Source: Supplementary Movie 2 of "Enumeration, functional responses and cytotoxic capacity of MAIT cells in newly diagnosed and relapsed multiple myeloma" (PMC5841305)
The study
The authors count and test MAIT cells, T cells that recognise vitamin-B-related antigens presented by the molecule MR1, in myeloma patients. They also study in culture how MAIT cells from healthy donors respond to myeloma cell lines.

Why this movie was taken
It is a higher-magnification view for following an individual MAIT cell with myeloma cells. Human MAIT cells, expanded in vitro and sorted, were loaded with the calcium dye Fluo-4 (green, brighter when calcium rises) and mixed 1:1 with RPMI-8226 human myeloma cells. The medium contained 100 nM of the MAIT antigen 5-OP-RU and propidium iodide (red, enters cells whose membrane is no longer intact). Grey is brightfield/DIC. Single confocal sections about 5 µm thick, 40x air objective, 37 °C, one image every 20 s. Single panel; the printed clock (min:s) runs from 00:00 to 46:20. No scale bar; the stated acquisition pixel size is 378.8 nm, but it is unsure whether this holds for this small crop.

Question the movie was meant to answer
How does a MAIT cell behave around antigen-pulsed myeloma cells, does its calcium signal change, and does anything happen to the myeloma cells, and when?

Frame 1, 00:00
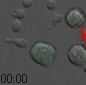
Human MAIT cells are being tested as killers of myeloma cells. RPMI-8226 cells can capture 5-OP-RU on MR1 and display it at their surface. In T cells generally, receptor recognition of such a complex opens calcium stores and then membrane channels; the sustained calcium rise stops migration, helps stabilise a synapse and supports release of perforin and granzymes. Fluo-4 should report that triggering, and propidium iodide the moment a target's membrane fails.

At the start, most MAIT cells in view, the smaller cells, appear to be at resting calcium, with almost no Fluo-4 signal. Two are stretched into a body with a narrow tail, the polarised shape of crawling, searching T cells, while others are rounder. One elongated cell lies just beside the large central myeloma cell without a clear contact. A small, brighter cell at the field's edge, next to another myeloma cell, may be a MAIT cell already signalling, but it is mostly cut off.

The three large myeloma cells exclude propidium iodide, so their membranes are intact. The central and upper ones carry two to three times more grainy green signal than the third. Autofluorescence alone should be more even, so these two have probably taken up a little Fluo-4 and may report their own calcium too. One propidium iodide-positive cell at the edge was dead before filming began, so its death cannot be attributed to anything seen here.

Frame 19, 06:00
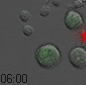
The elongated MAIT cell has met the central myeloma cell and stayed with it, probably after recognising MR1-bound 5-OP-RU. Its front touches the target at 00:20, still dim, and by 00:40 its body overlaps the target's outline with only the tail outside. Fluo-4 then rises sharply where the two overlap, from 01:00 to a peak at 01:20–01:40 of about twice the target's own signal and many times that of the free MAIT cells. Touch first, calcium about 40 seconds later and an end to crawling is the order expected of receptor triggering. The bright region follows the MAIT cell as it shortens into a bulge by 02:00 and shifts round the target's edge, then dims by about a third but stays raised. Overlap with the target's signal limits how exactly the rise can be judged. From about 05:00 the MAIT cell has no clear separate outline, but a brighter patch persists within the myeloma cell's outline. It has probably slid under or over its target; this single section cannot settle which, or exclude entry.

Other MAIT cells keep crawling, alternating rounded and stretched shapes. One brushes past the upper myeloma cell without an evident Fluo-4 rise, so touching alone does not ensure triggering. The central target still excludes propidium iodide: any attack has not yet opened its membrane.

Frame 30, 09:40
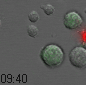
The MAIT cell's encounter with the central myeloma cell has produced no visible damage: more than nine minutes after first contact the target still excludes propidium iodide and shows no blebbing. In cytotoxic T cells generally, killing can take minutes to hours after contact, so this neither confirms nor excludes an attack.

The presumed MAIT cell still shows as a brighter patch within the target's outline until about 08:40, then blends into an even, grainy signal by 09:00–09:40. The local calcium rise has therefore lasted more than seven minutes, long enough to be a real response rather than a flicker. Its end may mean that calcium has fallen or that the cell has moved out of the optical section; no MAIT cell is seen leaving. What remains resembles the signal of the upper myeloma cell, which has no stably attached MAIT cell in view, so it is probably the target's own.

The three free MAIT cells keep shifting, putting out and withdrawing short protrusions with Fluo-4 near baseline, as expected of searching cells. The stretched MAIT cell that brushed the upper myeloma cell slides round its far side and goes out of view by about 09:00 without stopping.

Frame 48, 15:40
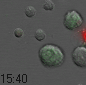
The central myeloma cell changes state without losing membrane integrity. At 10:40, within 20 seconds, green signal about doubles across its whole outline while the upper myeloma cell stays steady; it drops partway by 11:00 and returns to its earlier level by about 14:00. If this target has taken up some Fluo-4, brief calcium entry is possible. In other killer T cell systems, perforin causes short calcium rises in targets that often repair and survive (PMC8410835), so continued exclusion of propidium iodide five minutes later does not rule out a sublethal hit. A calcium response in the hidden MAIT cell, or one arising within the target itself, could also contribute.

The target then loses its round shape, broadening and becoming lopsided, so its cortex is probably being remodelled or pushed. From 11:40 a rounded feature recurs inside its outline; it may be the hidden MAIT cell, or a nucleus or vacuole.

One free MAIT cell moves closer to this target, still near baseline Fluo-4 and without clear contact. A small, compact newcomer with faint propidium iodide signal may be a damaged cell. The upper myeloma cell also changes shape, so deformation alone does not show killing.

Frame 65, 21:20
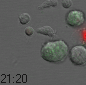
The rounded feature within the central myeloma cell now looks more like the hidden MAIT cell. It matches the free MAIT cells in size, has a sharp rim, carries slightly brighter green signal at 18:40–20:20, and sits beside a notch that splits the target's outline into two lobes. The MAIT cell is probably wedged over, under or into its target, though a nucleus or vacuole is not excluded. By 21:20 the rim blurs while the lobes remain. The target still excludes propidium iodide, so any attack has not breached its membrane.

A second MAIT cell probes this target. It reaches toward it around 16:40, then stretches into a crawling shape with a ruffling front close to the target's surface. Its Fluo-4 stays near baseline, which fits searching rather than triggering.

The upper myeloma cell has a small propidium iodide patch near the dead neighbour. The patch does not spread, so it is probably adhering debris rather than membrane failure.

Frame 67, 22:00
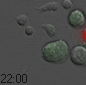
The second MAIT cell now points its front at the central myeloma cell and may be starting to signal. Its front swings round from skimming past the target to facing it, with the narrow tail trailing behind. At 22:00 faint, grainy Fluo-4 signal appears through its body, while the other free MAIT cells stay near baseline. This could be a small calcium rise from an early, fine contact with MR1-bound antigen. However, it is weak and seen in only one frame, a thin gap still seems to separate the cells, and the cell keeps its crawling shape, so it has not clearly committed to a synapse.

The target's notch flattens into a straight edge with a small peak near the approaching cell. The two lobes were therefore not a fixed division, and the notch is weaker evidence for a wedged MAIT cell than I suggested. The upper myeloma cell also becomes pointed without an attached MAIT cell, so such reshaping is not specific to attack. Both still exclude propidium iodide.

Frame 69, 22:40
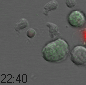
The second MAIT cell is now touching, or almost touching, the central myeloma cell, feeling it with its front rather than settling onto it. A thin protrusion reaches toward the target's small peak by 22:20, and 20 seconds later the front has spread into ragged, finger-like extensions at the target's edge, with the body and tail still stretched out behind. Such fast remodelling probably reflects actin-driven protrusion, which would let T cell receptors sample MR1 over a wider area.

Fluo-4 does not build as contact forms: the faint grains seen at 22:00 persist at 22:20 and are sparser by 22:40. That weakens my suggestion of an early calcium rise; the cell may not yet have engaged enough MR1-bound 5-OP-RU to trigger.

The target keeps its shape and still excludes propidium iodide. The other free MAIT cells go on reshaping near baseline Fluo-4, and the damaged-looking compact cell gains no clear propidium iodide signal.

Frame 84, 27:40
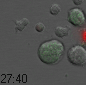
The second MAIT cell has broken off its probing of the central myeloma cell and gone back to searching, but the target responds meanwhile. As the contact ends, green signal climbs across the target from about 23:00, reaches nearly twice its 22:00 level at 24:00–25:00, and returns to that level by 27:40, while the upper myeloma cell stays steady. This second rise is slower and longer than the one at 10:40. It fits calcium entry into a target holding some Fluo-4, perhaps after a sublethal hit, but the short-lived contact, the hidden MAIT cell or the target's own calcium could each be the source.

By 23:20 the MAIT cell has pulled its front off the target; it then stretches out alongside, passing close again around 26:00 with a broad, thin leading edge. By 26:40 it has shortened, and by 27:40 it extends ruffles away from the target, toward the upper myeloma cell. Its Fluo-4 stays near baseline, so it did not visibly trigger, which argues against it as the attacker here.

The central target keeps its small peak until about 26:40, then rounds up and still excludes propidium iodide, so this reshaping is reversible. A rounded feature shows inside it around 25:20–26:40 and fades by 27:40, leaving the hidden MAIT cell's whereabouts unresolved.

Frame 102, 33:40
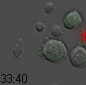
The central myeloma cell has abruptly started blebbing, the first strong sign of injury in a target here. Until 32:00 it is smooth and round; at 32:20–32:40 tiny bumps show on its left edge, and by 33:40 a cluster of rounded buds covers that side, with another bud near its top, while the main body narrows and draws away. Contraction tearing membrane from cortex probably drives this, as in caspase-driven apoptosis, including that induced by granzymes. Propidium iodide stays out, so the membrane is not yet permeable. No green flash accompanies the change: the target's signal has instead fallen by about a third from its 27:40 level by 30:00 and stays low as blebs appear.

The attacker is uncertain. No free MAIT cell touches the blebbing side: the leftmost one stretches and crawls past at a distance, and the second stays rounded just off the target, both near baseline Fluo-4. The MAIT cell lost to view since about 09:00 is the best candidate, as the only one that clearly signalled on this target. The second cell's brief contact ended about nine minutes before blebbing and was followed by the target's green rise, so it is also possible. Spontaneous apoptosis is not excluded. Damage after so long a quiet period shows that earlier intactness did not exclude an attack.

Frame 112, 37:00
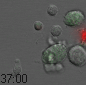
The central myeloma cell is now blebbing violently all around, most likely executing apoptosis while its membrane still excludes propidium iodide. Buds on its left side swell and reshape within 20–40 seconds, buds on top multiply between 34:20 and 35:20, and large lobes line the bottom by 37:00, as the body narrows into an uneven oval. In apoptotic cells generally, caspase-cleaved ROCK1 drives forceful actin-myosin contraction and blebbing (PMC8087448), and pressure inflates membrane where it detaches from the cortex. The blebs' weak green signal suggests they hold mostly clear cytoplasm.

Buds on several sides make a re-emerging MAIT cell a poor explanation for most of them. At 37:00 a bright green, dark-ringed spot appears within the target; it could be the hidden MAIT cell signalling, local calcium entry into the target, or an overlying bleb, and one frame cannot decide.

The leftmost MAIT cell crawls away, and the second briefly nears the upper myeloma cell, both near baseline Fluo-4. The upper myeloma cell lengthens without blebbing, so this injury is confined to one target.

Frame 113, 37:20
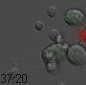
The dying myeloma cell keeps remodelling its blebs within 20 seconds, so its cortex is still working and this is not yet passive swelling. The row of lobes along its lower side gives way to one main bud with a faint, thin-walled bulge around it. The crescent-shaped bud on top is gone, and a knobbly cluster now fills the gap toward the neighbouring myeloma cell. Blebs probably collapse as actin and myosin reassemble beneath them while pressure forces out others elsewhere. Propidium iodide still stays out.

The second MAIT cell loses its round shape and is now linked to the target's top by a bright, lumpy bridge. This could be its own front or a target bleb pressed against it; its Fluo-4 stays near baseline, so renewed contact has not visibly triggered it.

The bright green spot inside the target is dimmer and more spread out, though still present in a rounded feature. That weakens the case for a strong, sustained calcium signal in a hidden MAIT cell.

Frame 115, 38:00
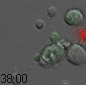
The second MAIT cell now gives its clearest calcium response so far, while pressed against the dying myeloma cell. Faint Fluo-4 grains appear through its body at 37:40, and by 38:00 it is a compact, distinctly brighter cell seated on the target's top, while the other free MAIT cells stay dim. Stopping, rounding and calcium rising together fit T cell receptor triggering by MR1-bound 5-OP-RU, now after renewed contact. ATP or other material from the injured target could also raise calcium. Since blebbing began about five minutes earlier, this signal cannot have started the injury, though the cell's earlier probing might have contributed.

The target still excludes propidium iodide and keeps recycling blebs: its large lower bud extends, then largely disappears as a rounded bud grows from its left side. Its interior becomes coarser and patchy, perhaps as its contents condense. The lumpy bridge now sits beside the MAIT cell as separate lobes, so it was probably mostly target blebs.

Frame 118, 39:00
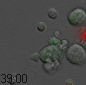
The second MAIT cell is holding its contact and spreading on the dying myeloma cell, so this encounter looks more committed than its earlier probing. Fluo-4 stays raised through 38:40, brightest in one part of the cell. By 39:00 the cell has flattened into a low cap against the target and its signal is dimmer, though still above that of the free MAIT cell nearby. Spreading with sustained calcium fits a forming synapse, with the dimming perhaps a partial calcium decline. However, thinning or a shift out of the optical section could also lower the signal, and adjoining target blebs blur the cell's edge.

The target still excludes propidium iodide while its blebs turn over. A grainy lobe beside the MAIT cell swells at 38:20 and shrinks within 20 seconds, whereas large clear lobes grow underneath by 39:00 and the left bud persists, joined by a narrowed neck. The bright internal spot lasts until 38:40, then fades into the grainy interior, leaving its origin, hidden MAIT cell or target structure, unresolved.

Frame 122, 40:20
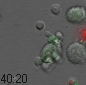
The myeloma cell is still actively blebbing while its membrane excludes propidium iodide, so it remains in an apoptosis-like phase before permeabilisation. Its lower blebs turn over in tens of seconds: the clear lobes shrink, two rounded ones stand out at 40:00, and one dominates by 40:20. The left bud persists throughout, perhaps because its cortex is no longer pulling it back. The body narrows and tilts, consistent with continued contraction. Bright patches inside come and go near the bleb bases; they are pale as well as green, so folded membrane could explain them better than calcium pulses.

The second MAIT cell stays on top, rounding from a cap into a dome by 40:00, then becoming narrow and irregular. Its Fluo-4 signal stays raised in every frame, about two to three times that of the target's body beneath it and roughly ten times that of the free MAIT cell nearby. Clear target blebs carry far less, so a triggered MAIT cell explains this body better than target cytoplasm, although pale buds adjoin it and blur its edge. Calcium held up for more than two minutes of contact fits sustained triggering. The other free MAIT cell stays dim and unattached.

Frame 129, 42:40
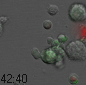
The dying myeloma cell continues to bleb while its membrane still excludes propidium iodide. The clear blebs beneath it largely retract, leaving one main bud at its lower edge. The long-lived left bud lengthens on a narrow neck by 42:40 but stays attached, so nothing has yet been shed as an apoptotic body.

Green signal jumps across the target's body at 40:40 and then stays above its earlier level while the upper myeloma cell does not change. Calcium rising in the dying target would do this, as would dye concentrating in a shrinking body. From 41:20 much of it gathers in a rounded, brighter region that lasts through 42:40. It is about the size of a MAIT cell, so the hidden cell with raised calcium is again possible, but a condensing part of the target would look similar.

The presumed second MAIT cell remains strongly signalling on top, its Fluo-4 many times that of the free MAIT cell. It loses its single outline: from 41:20 a bright lobe pushes out to the right, forms a point at 42:00, then lies against a clear bud. This is probably the MAIT cell extending over the blebs, though target cytoplasm entering one is not excluded. The neighbouring myeloma cell, now touching, shows no blebbing.

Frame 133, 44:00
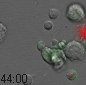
The dying myeloma cell remains in active blebbing rather than breaking apart, and still excludes propidium iodide. Its left bud swings around its attachment and becomes shorter and rounder by 44:00 without separating. A clear bleb appears underneath at 43:00 and is gone by 43:40, leaving a folded lower lobe; continuing contraction and cytoplasmic flow probably drive this.

The rounded, brighter green region inside shrinks towards the bleb bases, turns grainy and reappears as a compact patch beside a deep fold. This weakens the case for an intact hidden MAIT cell and favours shifting target contents.

On top, the brighter outer lobe, probably the second MAIT cell, changes within 20-second steps from round to pointed and then into a compact, ridged form. It stays among the brightest structures in contact with the target through 43:40, so its calcium has probably been raised for nearly six minutes. Between 43:40 and 44:00 its signal drops by almost half. Calcium may be falling, dye may be leaking, or the cell may be sliding out of the optical section. Below, a small, separate cell retains internal propidium iodide alongside green signal, so it is probably damaged, with no visible link to this target's injury.

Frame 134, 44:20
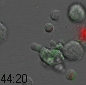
The dying myeloma cell is still driving blebs under pressure, and in 20 seconds its left bud grows from a single sphere into a two-part sausage. The new tip is clear, while faint green signal stays in the part nearer the body. Probably a secondary bleb has burst from a weak point in the bud's cortex and filled with fluid before organelles or dye-rich cytoplasm could follow. The bud stays attached, so it has not become a free apoptotic body.

The folded lower lobe becomes a smooth, pale bulge with almost no green, as if refilled with clear fluid. Inside, the compact bright patch gives way to a dimmer, dark-centred ring near the lower edge. This could be a vacuole or a bleb seen end-on, and such rapid change again argues against an intact, signalling MAIT cell there.

Propidium iodide still stays out of the target. The top lobes keep their arrangement, but the Fluo-4 signal that marked the presumed MAIT cell there does not recover and dims a little more, so its response is no longer at its earlier strength. The neighbouring myeloma cell smooths its ragged lower edge without blebbing.

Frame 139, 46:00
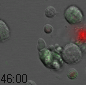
The dying myeloma cell is still blebbing with its membrane intact to propidium iodide, more than thirteen minutes after injury became visible. The two-part left bud merges into one swelling within 20 seconds, so the secondary bleb I proposed was short-lived. The bud then swings upward and lengthens into a mostly clear oval by 46:00, probably filled by pressure-driven fluid while still tethered to the body. The pale lower bulge draws back by 45:20, leaving a smoother lower edge, as expected if its cortex has contracted again. Green signal shifts among grainy bright regions and dark gaps inside, which fits displaced organelles and cytoplasm better than an intact MAIT cell.

On top, the outer lobe becomes a distinct sphere with a banded interior by 45:20, then a compact, irregular form, and its green signal keeps fading to about a quarter or less of its 43:40 level. Either the triggered MAIT cell has lost its calcium signal, shrunk or slipped out of the section, or a target bleb now occupies its place; the lobe is smaller than the free MAIT cell, so its present identity is open. The fading does not undo the earlier response.

The upper free MAIT cell withdraws a short tail and rounds up, near baseline Fluo-4. Neither nearby myeloma cell blebs.

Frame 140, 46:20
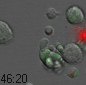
The dying myeloma cell is still blebbing as the recording ends, so contraction and pressure are still working behind a membrane that excludes propidium iodide. Within 20 seconds its tethered left bud rounds from an oval into a clear balloon, and a thin-walled bleb pushes out again at the lower edge. The long green region inside gathers into a compact bright spot near that edge. Cytoplasm squeezed between blebs probably explains this better than a calcium pulse, though one frame cannot exclude one. The top lobe becomes a smooth oval with little green, smaller than a free MAIT cell; it could be a target bleb or what remains visible of the second MAIT cell.

The upper free MAIT cell, which had just rounded up, sends out a new, narrow protrusion with Fluo-4 near baseline, so it remains motile and apparently untriggered.

The movie therefore shows late, apoptosis-like injury in one contacted target, without membrane permeabilisation by 46:20. Two MAIT cells raised calcium on that target, one from the first minute and one after blebbing had begun. MAIT cell killing is plausible, with the first as the better candidate, but the lethal hit itself was not seen.

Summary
MAIT cells search for 5-OP-RU held on MR1. In T cells generally, recognition raises calcium, halts crawling and supports lytic granule release. Here, most MAIT cells keep changing shape with Fluo-4 near baseline. One touches the central myeloma cell at 00:20, brightens strongly at the contact from 01:00, peaks by 01:40, stays raised for more than seven minutes, and is lost to view by about 09:00. The target's own green signal then rises twice without propidium iodide entry: it doubles abruptly at 10:40, and nearly doubles again at 23:00–25:00, just after a second MAIT cell probes it and leaves without visible triggering. Its shape changes reversibly.

Blebbing starts at 32:20–32:40, surrounds the target by 37:00, and continues to the end. Clear blebs swell and retract in tens of seconds, so its cortex is probably still contracting under pressure, as in apoptosis. The second MAIT cell touches the blebbing cell again around 37:20, brightens more than tenfold by 38:00, and a bright body stays there until 43:40, then fades. Propidium iodide never visibly floods the target.

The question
The movie answers much of this. MAIT cells crawl, probe and often leave without a calcium response (22:00–27:40). Two MAIT cells do raise calcium on the central target: the first at 01:00–01:40, within a minute of touching, and the second at 38:00, staying raised for nearly six minutes. The first overlaps the target's own signal, and the second merges with blebs, so their later course is less certain. One myeloma cell is affected: blebbing begins about 32 minutes after first contact and is obvious at 37:00, 42:40 and 46:20. Its membrane still excludes propidium iodide at 46:20, about 14 minutes into blebbing. In a companion movie of this study, propidium iodide enters a MAIT-contacted blebbing target only about half an hour after blebbing, so this is not surprising. The nearby intact myeloma cells do not bleb. MAIT cell killing is plausible, but one event without a no-antigen or MR1-blocked control cannot prove it.

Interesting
1. The first MAIT cell disappears at its target and is not seen leaving. It may have slid over or under the target, left the optical section, or entered it as a cell-in-cell structure. My confidence in entry is low. Differently labelled membranes and three-dimensional imaging would decide.

2. The target's signal rises at 10:40 and at 23:00–25:00, minutes before blebbing, while the upper myeloma cell stays steady. In other killer T cells, perforin causes brief calcium rises in targets, survivable damage can add up, and blood-cell targets usually die within about 25 minutes (PMC8410835). Two sublethal hits adding up would fit, but the second rise lasts minutes, longer than typical perforin events there, and internal calcium release could explain both. I am sure of the rises and the sequence, not of the cause. A target calcium reporter and caspase sensor, with MR1 blockade or perforin inhibition, would test it.

3. The second MAIT cell triggers on a target that is already blebbing (38:00), having stayed near baseline when it probed the same cell intact. It may have met more MR1-bound antigen, or sensed ATP from the injured cell. I am confident of the calcium rise, not of the trigger. Blocking MR1 or ATP receptors would separate them.

